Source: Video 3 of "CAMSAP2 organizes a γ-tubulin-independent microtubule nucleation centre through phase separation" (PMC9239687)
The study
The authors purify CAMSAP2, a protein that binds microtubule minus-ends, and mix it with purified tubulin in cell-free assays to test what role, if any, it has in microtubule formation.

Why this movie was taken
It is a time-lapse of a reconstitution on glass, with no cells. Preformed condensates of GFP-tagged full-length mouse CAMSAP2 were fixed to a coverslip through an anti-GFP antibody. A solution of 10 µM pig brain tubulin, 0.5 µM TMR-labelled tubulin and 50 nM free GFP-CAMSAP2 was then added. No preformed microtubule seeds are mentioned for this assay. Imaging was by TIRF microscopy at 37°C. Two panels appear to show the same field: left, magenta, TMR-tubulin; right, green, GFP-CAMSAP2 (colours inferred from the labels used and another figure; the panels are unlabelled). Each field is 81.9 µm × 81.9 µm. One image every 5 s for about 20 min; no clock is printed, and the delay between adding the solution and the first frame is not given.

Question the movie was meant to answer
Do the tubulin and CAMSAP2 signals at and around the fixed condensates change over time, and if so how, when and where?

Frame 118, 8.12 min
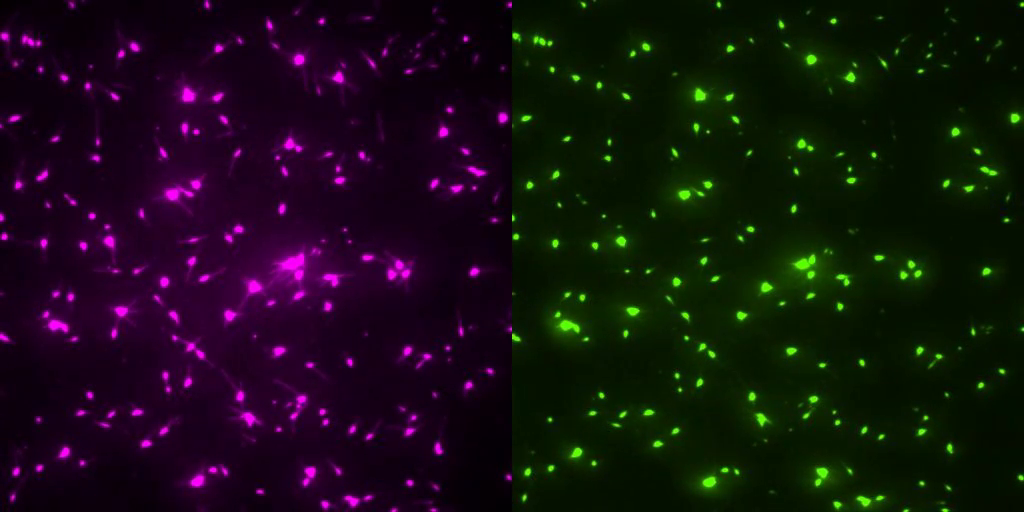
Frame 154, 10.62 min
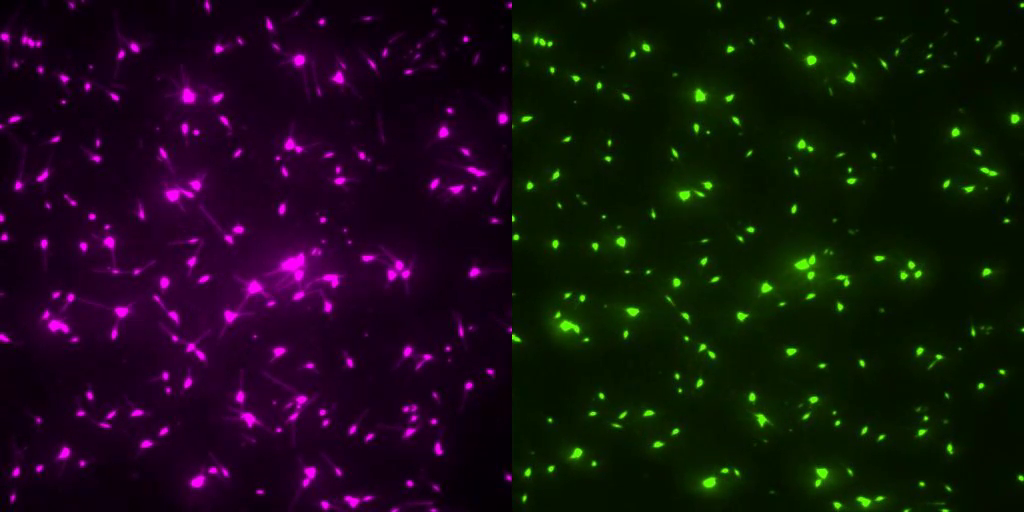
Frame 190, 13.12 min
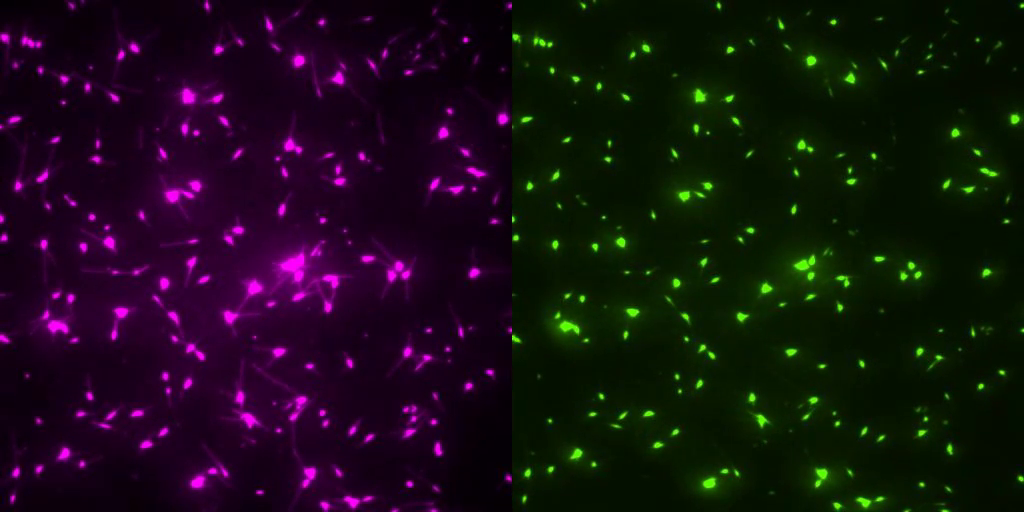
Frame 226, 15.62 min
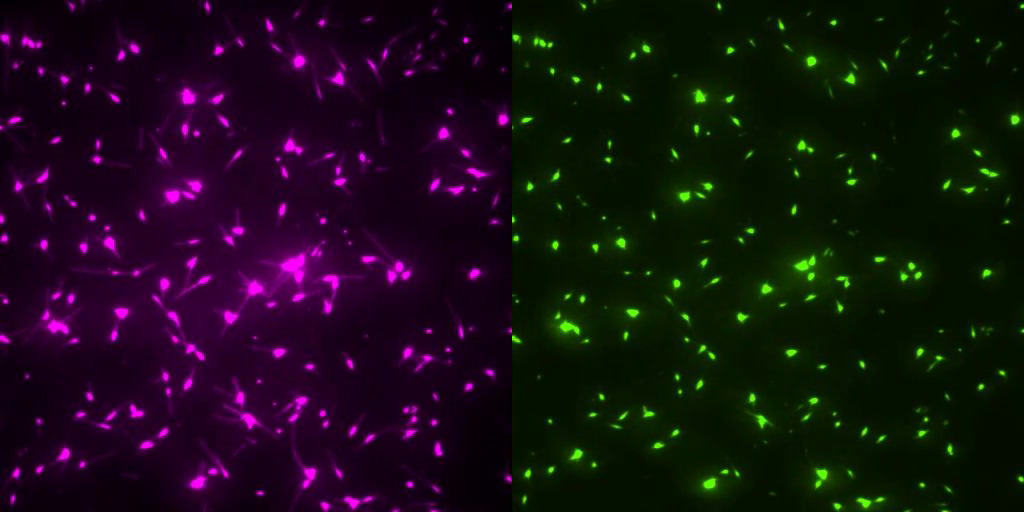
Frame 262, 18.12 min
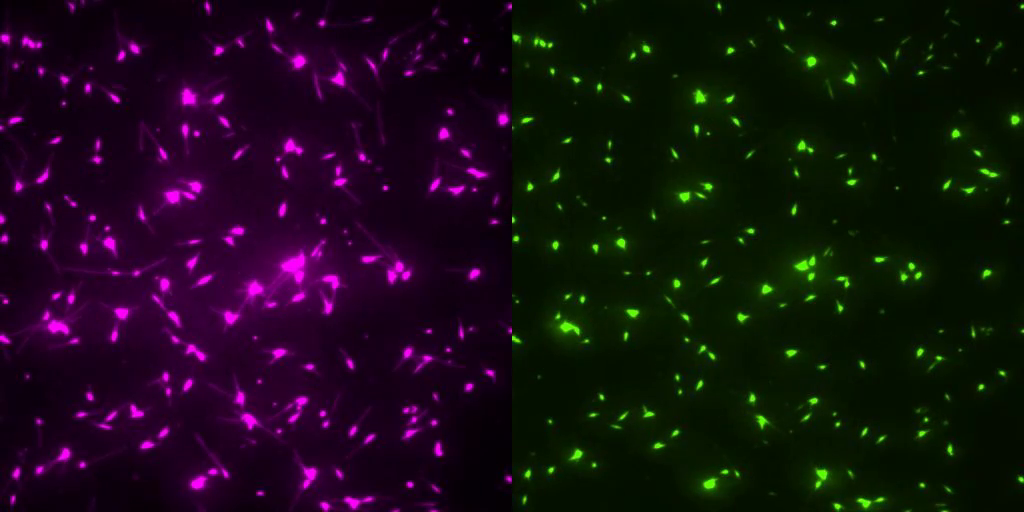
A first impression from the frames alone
Short microtubule bridges between neighbouring condensates seem to outlast free rays. Frames: the link from the condensate just left of the central cluster to its lower-left neighbour is visible by about 7 min and in nearly every later sampled frame to 20 min. The link in the diagonal chain is present from about 4.5 min, and the one from the farther-left condensate is seen in most late frames. Nearby free rays appear and vanish over minutes. A longer connection, about 9 µm, did break near 8.7-9.0 min, so bridging alone does not guarantee stability. Inference: a tip that reaches a second CAMSAP2 condensate may be captured or protected, or two opposing rays may overlap and be bound by CAMSAP2, giving a self-organised network of linked centres. Short length, with CAMSAP2 coating most of the bridge, could also explain it.

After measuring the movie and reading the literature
Some short links between droplets outlast free rays
In one recording, microtubule links across short gaps between CAMSAP2 droplets were lost about 30-40% less often than a chance model of two independent free rays predicts, but 32 of 46 link episodes still broke, and why some last is untested.

The cause of any long life of these links was not tested: that needs photobleach marks, polarity or a tip marker, and a second recording, none of which is available. What can be counted is how often links and free rays are lost.

Fixed CAMSAP2 condensates send out rays, and some reach a neighbour. Most links do not last: 32 of 46 link episodes broke and only 27 of 76 testable pairs ever linked, no more than expected by chance. Of six named links, one (6.0 um between centres) stayed on without a drop once it had crossed at about 8-9 min. The farther-left link stayed on but lost signal in four steps, the 3.8 um chain link had six drops, and the 5.6 um link broke completely twice; the 9.2 um connection broke near 9 min.

Even so, links across gaps of 0.8-2.6 um were lost less often than equally long free rays (0.19 v 0.30 and 0.13 v 0.36 per min). Because a gap can fill from both sides, I overlaid two independent free rays as a chance model. Real links were lost at 0.17 per min against 0.29-0.30 (p about 0.001), and 13 of 46 lasted at least 5 min (28% against 15-17%). Without the named pairs the difference is 0.20 against 0.28 (p 0.023). With a wider window as well it is not significant at the lower threshold (p 0.16) but is at the higher one (p 0.008). Removing the five longest lanes, a biased test, abolishes it (p 0.22). Median life of the shortest links was nearly unchanged, and longer gaps gave one episode. A condensate-clustered test was not run, so the p values may be too small.

The advantage is clear only in bright links, and mainly complete losses are rarer. This suggests that several filaments share the gap and are replaced, while pinning near the glass keeps them visible. But total drops also lean lower, with few events (29), so protection by the second condensate is not excluded. GFP on the steadiest link is too weak to judge coating.

The source paper reports microtubules connecting condensates and a meshwork, and draws one such link; Figures 4 and 6B, which show this assay, give no lifetimes. The nearest other paper opened, on MAP65 asters, gave none in the passages read. What is added is a modest loss-rate difference in one recording, since Video 4 is probably a crop of it.

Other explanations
1) Tip capture or protection by the second condensate (about 0.25). For: loss below the two-ended chance model; the 6.0 um link grows across from one side and stays. Against: 32 of 46 episodes break, the 5.6 and 9.2 um links break fully, there is no excess of linked pairs, and median life is nearly unchanged for the shortest gaps. Tips and polarity cannot be seen.
2) Overlap or coating by CAMSAP2 (about 0.1). For: GFP contrast rose on four of six links measured (2.4 to 5.5, 2.5 to 5.2, -0.2 to 7.2, 2.2 to 4.1). Uninformative: on the 6.0 um link GFP went 0.8 to 1.1 (SD 1.1), but its tubulin contrast in that lane was only 7.4, so a proportional GFP rise would be hidden; 82-85 showed no rise. No coverage-matched comparison with free rays was run.
3) Free rays swing or tilt out of view (included in the best guess). For: the wider window weakens the threshold-4 effect. Against: the threshold-8 effect survives it.
4) Chance or detection (about 0.2). For: few lanes carry the result; some long-lasting lanes look like dim haze; lanes sharing a condensate were treated as independent; no condensate-clustered test and no trimming of both real and chance sets was run. Against: early-frame false positives are near zero, and the effect remains without the named pairs at the narrow window.

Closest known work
Nearest: PMC9239687 (source; opened by passages) already reports microtubules connecting condensates and a meshwork. Left as new: a time-resolved loss rate for links against length-matched free rays, and stepwise loss and refilling, in one recording. PMC10367440 (opened by passages): MAP65/PRC1 condensates form asters; no bridge lifetime found. PMC6959270 (opened by passages): TPX2 condensates form asters and branched networks; no bridge lifetime found. PMC10940162 (opened by passages): rescue from CAMSAP3-stabilised stretches on single microtubules; no two-condensate geometry in those passages. PMC6616649 and PMC6200392 (abstracts only): PRC1/KIF4A stabilise antiparallel overlaps; different crosslinker.

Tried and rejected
Repeated frames, drift, saturation and focus as the cause. The simple free-lane control was replaced by a two-ended chance model. Uniform stability of the named links: rejected, one of six was steady from spanning to the end. Video 4 as an independent repeat: rejected (match 0.73-0.80, the best scale was the largest tried). My earlier statement that missing GFP on the 6.0 um link argues against coating is withdrawn: the signal is too weak to tell. A first profile script gave no output and was rewritten.

